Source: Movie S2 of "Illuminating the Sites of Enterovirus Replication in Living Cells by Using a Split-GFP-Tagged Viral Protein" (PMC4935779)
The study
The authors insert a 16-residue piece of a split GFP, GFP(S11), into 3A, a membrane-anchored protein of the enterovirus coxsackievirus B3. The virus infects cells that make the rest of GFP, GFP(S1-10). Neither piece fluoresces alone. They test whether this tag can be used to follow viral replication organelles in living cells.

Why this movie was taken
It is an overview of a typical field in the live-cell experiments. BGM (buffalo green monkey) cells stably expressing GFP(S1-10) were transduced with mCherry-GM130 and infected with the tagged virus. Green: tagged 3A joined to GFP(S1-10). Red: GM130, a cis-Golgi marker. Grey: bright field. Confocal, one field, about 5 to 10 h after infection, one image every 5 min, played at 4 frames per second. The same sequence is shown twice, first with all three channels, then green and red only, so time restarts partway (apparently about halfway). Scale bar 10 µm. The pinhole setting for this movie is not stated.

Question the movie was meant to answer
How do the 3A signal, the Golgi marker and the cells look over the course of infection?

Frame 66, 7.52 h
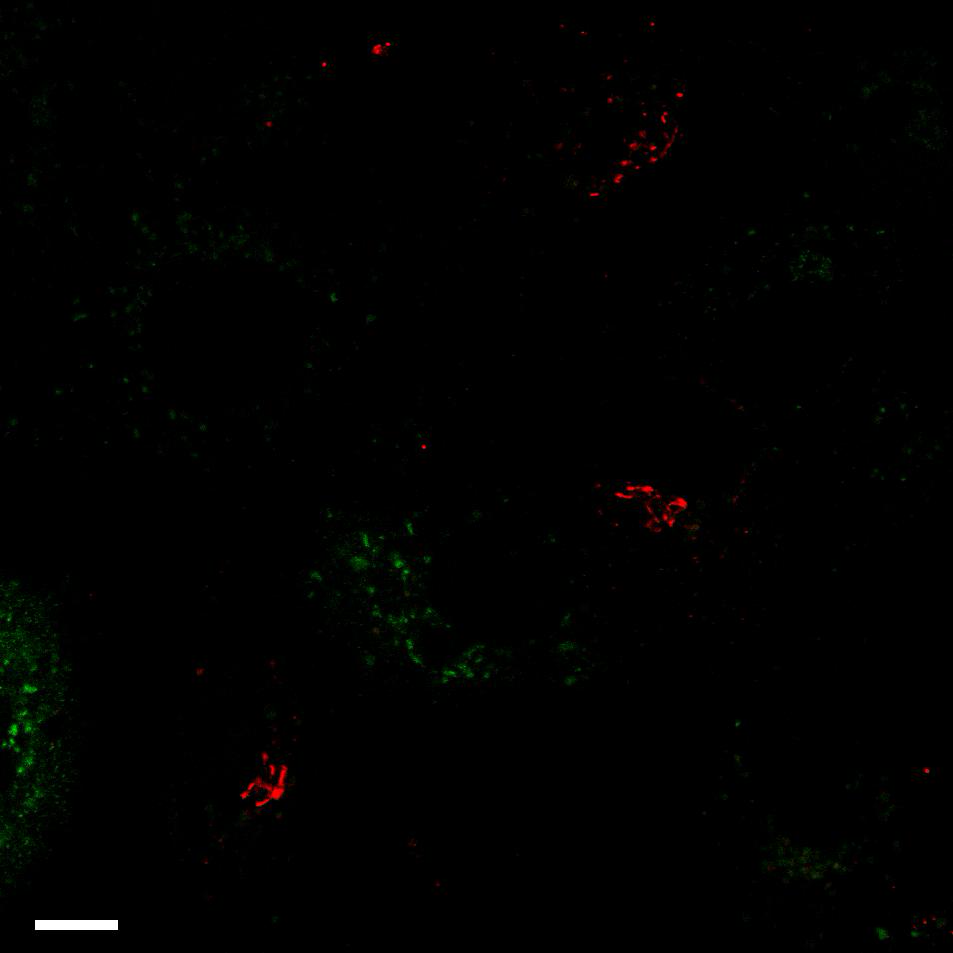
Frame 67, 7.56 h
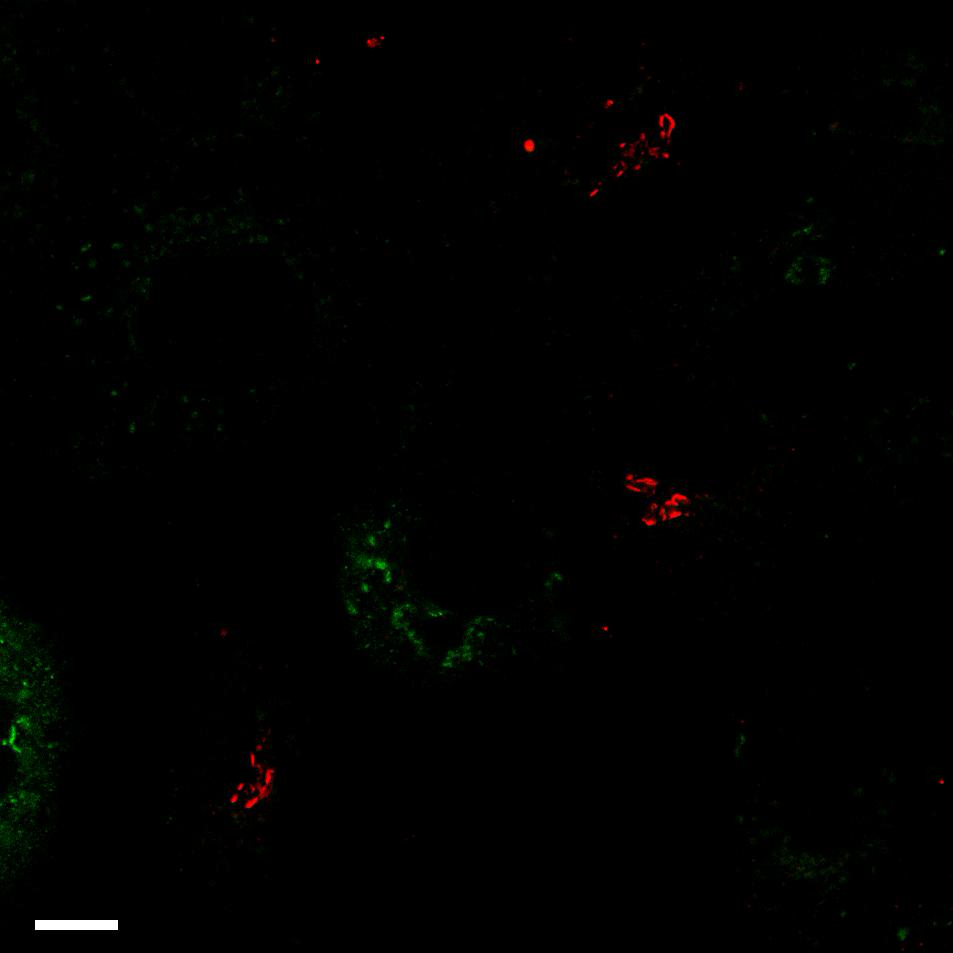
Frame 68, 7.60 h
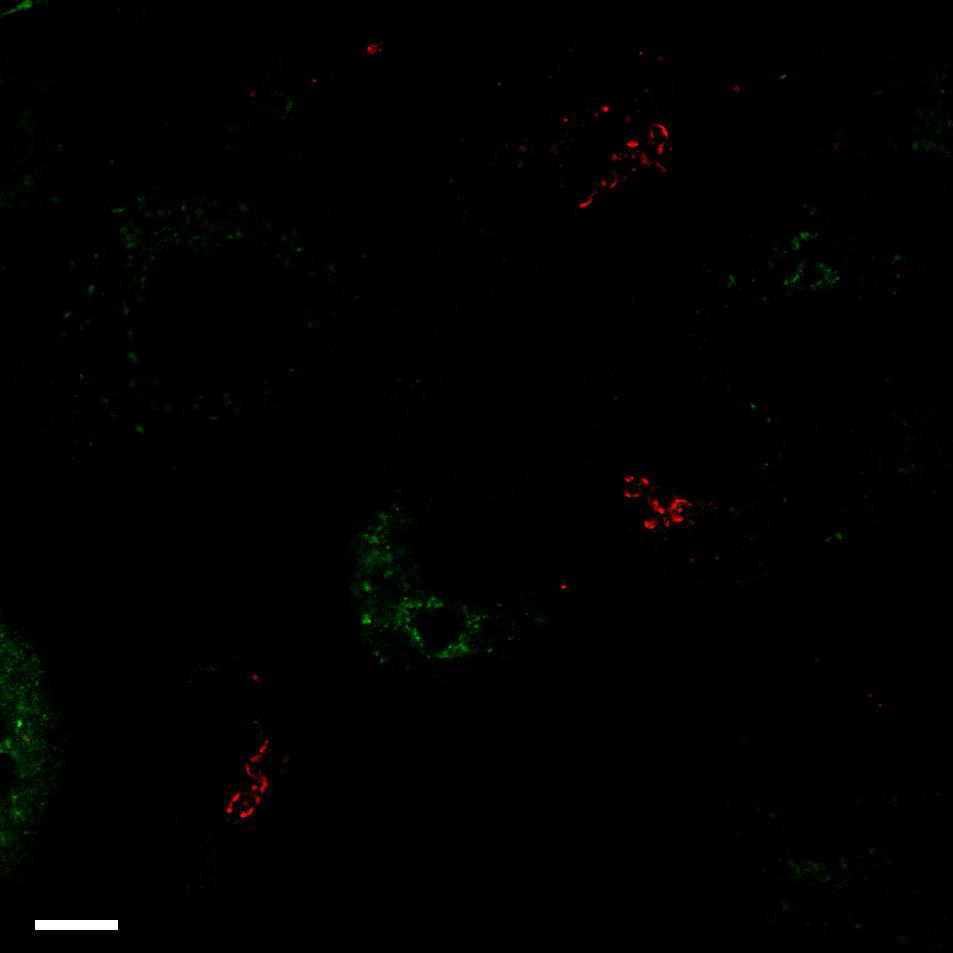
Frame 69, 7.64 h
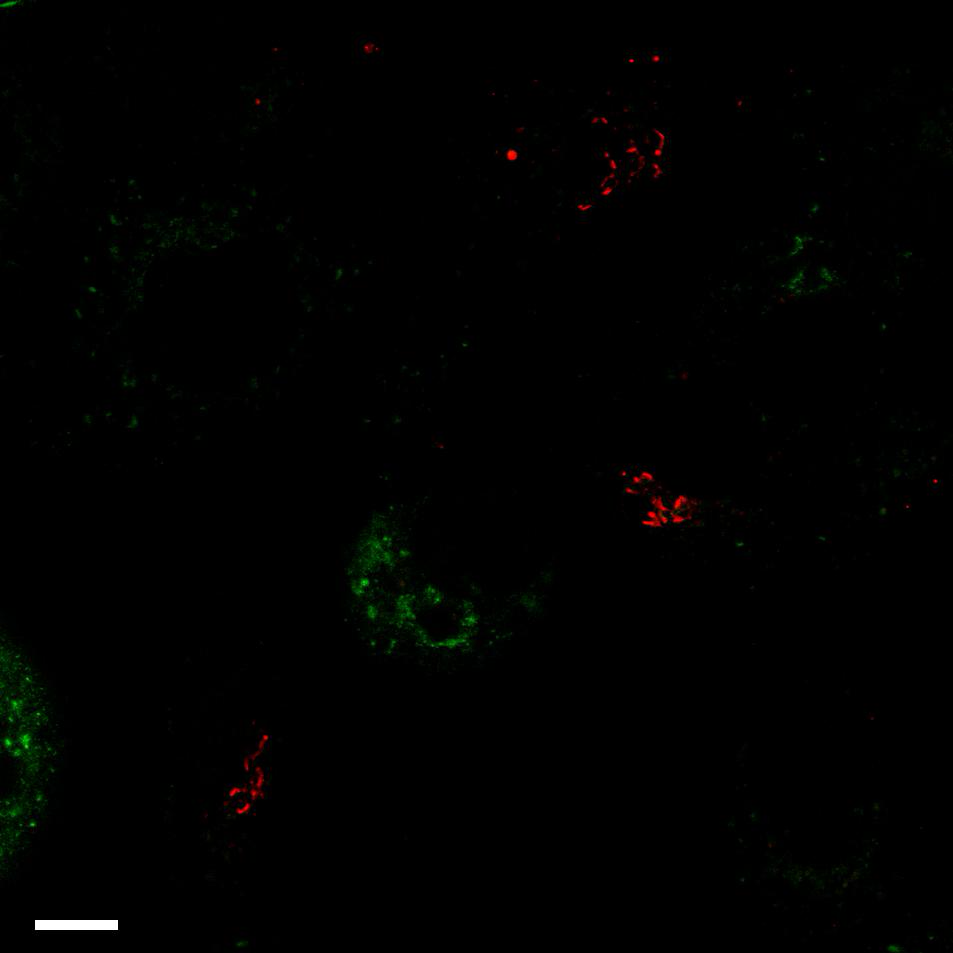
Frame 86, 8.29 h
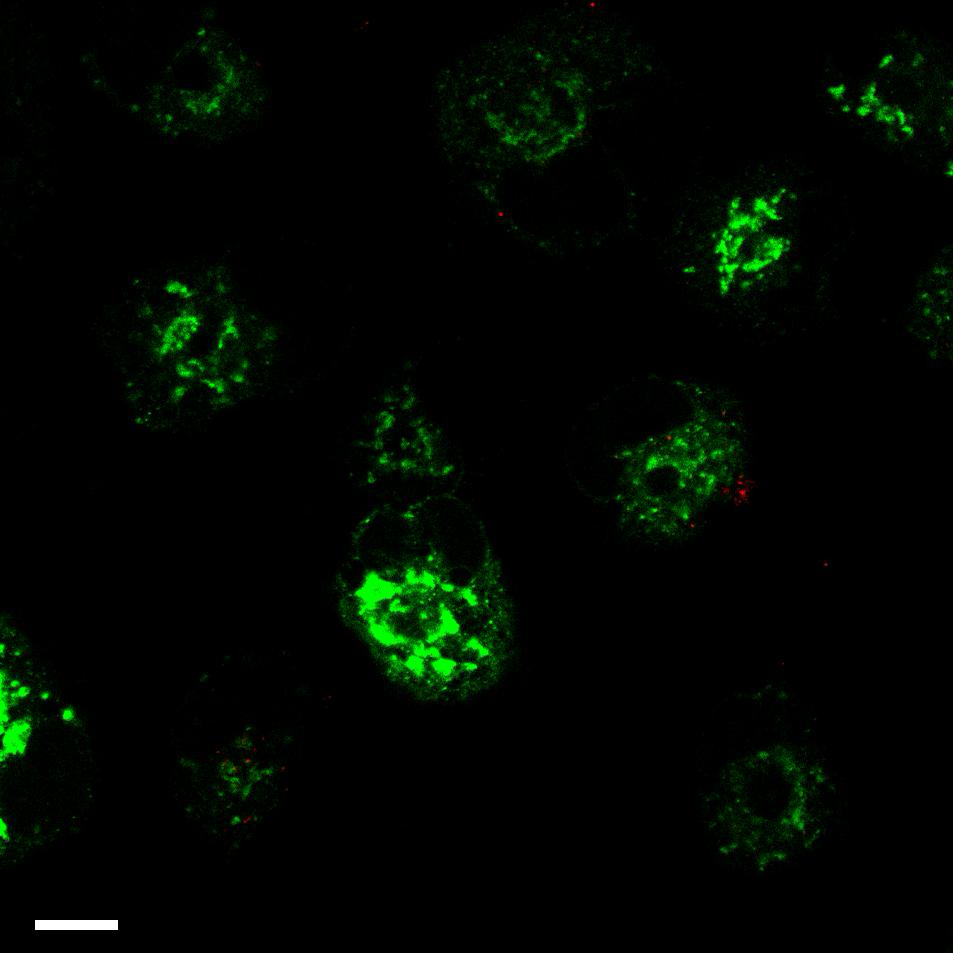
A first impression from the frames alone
GM130 curls into a loop, then 3A appears between the fragments rather than on them. Frames: GM130 outlines an open triangular loop at frame 71. By frames 74-78, 3A lies between or beside GM130 pieces with only partial overlap, and by frame 82 little GM130 remains there while 3A is still dim. Inference: 3A may enter a different Golgi subcompartment, or an ER-Golgi interface, before the cis matrix is lost, or GM130 may be displaced from membranes as 3A arrives. Sequential channel acquisition of moving membranes could also separate the signals.

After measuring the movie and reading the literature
Viral protein gathers beside the Golgi marker
In the four infected cells checked, a viral membrane protein builds up next to, and in three of them partly on, pieces of the cell's Golgi marker before or while that marker disappears, which the source paper already reports and a follow-up electron-microscopy paper largely explains.

The strict claim, that 3A sits between GM130 pieces and not on them, fails its own test. I compared the overlap with that obtained after shifting one channel. In 0 of 4 cells, and in no frame, was overlap below chance, although the test separates 'on' from 'beside' in synthetic controls. In 3 of 3 GM130-marked cells of Movie S2 overlap was above chance in some frames even after subtracting red-to-green leak; in the index cell 18-33% of 3A pixels at frames 73-78 lay on GM130, against 8-15% expected, frame 74 not being significant. Stricter thresholds weaken this excess. In the Movie S1 cell overlap was at chance throughout. The tests that would identify the membrane (a second Golgi or ER marker, simultaneous detection) cannot be run on these files.

What is seen is adjacency. At frames 72-78 3A comes up beside and among GM130 pieces with partial overlap, and GM130-bright pixels fall from 534 (frame 71) to 59 (frame 79) while green rises more than tenfold. The same neighbouring pattern is visible in the other two marked cells and in Movie S1. The order is less clear in the top cell, where GM130 falls at frame 77, before bright 3A. GM130 loss falls at different frames in the three cells (77, 79, 85), which argues against uniform bleaching as the whole cause, though red declines slowly from the start and a focal shift is not excluded.

The 'loop' does not stand. At frame 71 GM130 is 16 separate pieces with no enclosed space, and a mock-infected cell shows an open GM130 ring. From frame 80 most red near the index cell is a separate body at its outer edge.

The most likely explanation is that 3A gathers on replication membranes arising from Golgi membranes without GM130, next to the cis cisternae. This is inferred from published work. The source paper says Golgi-region 3A 'rarely colocalized directly' with GM130, shows it in Fig. 5B, and proposes either a GM130-negative compartment or transient residence. Melia and colleagues, with the same virus and marker, then found ER-linked 3A foci first and Golgi-region replication membranes continuous with trans-Golgi tubules. Loss of GM130 from membranes, or brief 3A residence on them, remains possible.

All figures of the source paper were opened; only Figs. 5 and 6 show this experiment. Nothing new remains except a brief above-chance overlap in three cells, which is weak and open to optical explanation.

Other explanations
(1) One shared or unresolved region: 3A partly on GM130 membranes, transiently, with the gap exaggerated by thresholding. About 15%. For: above-chance overlap in 3 of 4 cells. Against: Movie S1 at chance in all frames tested; Melia 2019 resolves neighbours.
(2) Acquisition separation (registration, channel order, moving membranes), as main cause about 5%. For: 1-3 px best shift; 5-min sampling. Methods: positions imaged sequentially; channel order not stated. Against: shifting by up to 5 px raises Pearson only to 0.43 in the index cell at 74-78 and 0.29 in Movie S1 at 15-30.
(3) GM130 leaves or is degraded on membranes as 3A arrives: about 10% as main cause, may coexist. For: GM130 falls as 3A rises, and early in the top cell. Against: in the index cell 3A already lies beside bright GM130 pieces at 72-76. Needs a second Golgi marker.
(4) Infection-induced loop: unlikely, under 5%; mock ring, no loop at 71.
(5) Bleaching or focus for the GM130 loss: uniform bleaching does not fit the 3 cells, whose losses fall at different frames (top 77, index 79, bottom-left 85). But red also declines slowly in all 3 from 66 on, so some bleaching or drift is possible, and focal change in any one cell is not excluded.

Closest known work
Nearest: PMC4935779 (the source, opened): same virus, cells, marker, movie, observation and both interpretations. Nothing in the finding is new beyond choosing this cell; my overlap numbers are the only addition and weaken the exclusion wording for Movie S2. PMC6561026 (Melia 2019, opened): same split-GFP virus and mCherry-GM130 with serial EM; peripheral 3A foci on ER first, then Golgi-region 3A near GM130 cisternae with TGN continuity; differs by resolving the membranes. PMC7600424 (opened by keyword only): live reporters of CVB remodelling; passages seen do not test 3A against GM130. PMC4551966 (abstract only): VP1 binds GM130 and leads to its degradation; bears on rival 3.

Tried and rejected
First Movie S1 overlap (Pearson 0.7-0.8) was false: the white scale bar was in the crop; redone without it. In a check a few small-count frames gave impossible values above 1 because shifted or actual overlap outside the region was counted; replaced by the region-limited test of a check. Leak from red to green measured and subtracted; it did not remove the above-chance overlap. Test for overlap below chance: negative in 4 of 4 cells. Stricter thresholds: excess mostly not significant. Enclosed-hole test: positive at 66-68, negative at 71. Pass-to-pass frame matching by correlation: clear only for frame 71. My earlier statement that Movie S1 shows exclusion-like overlap 'at or below chance' is narrowed to 'at chance'.

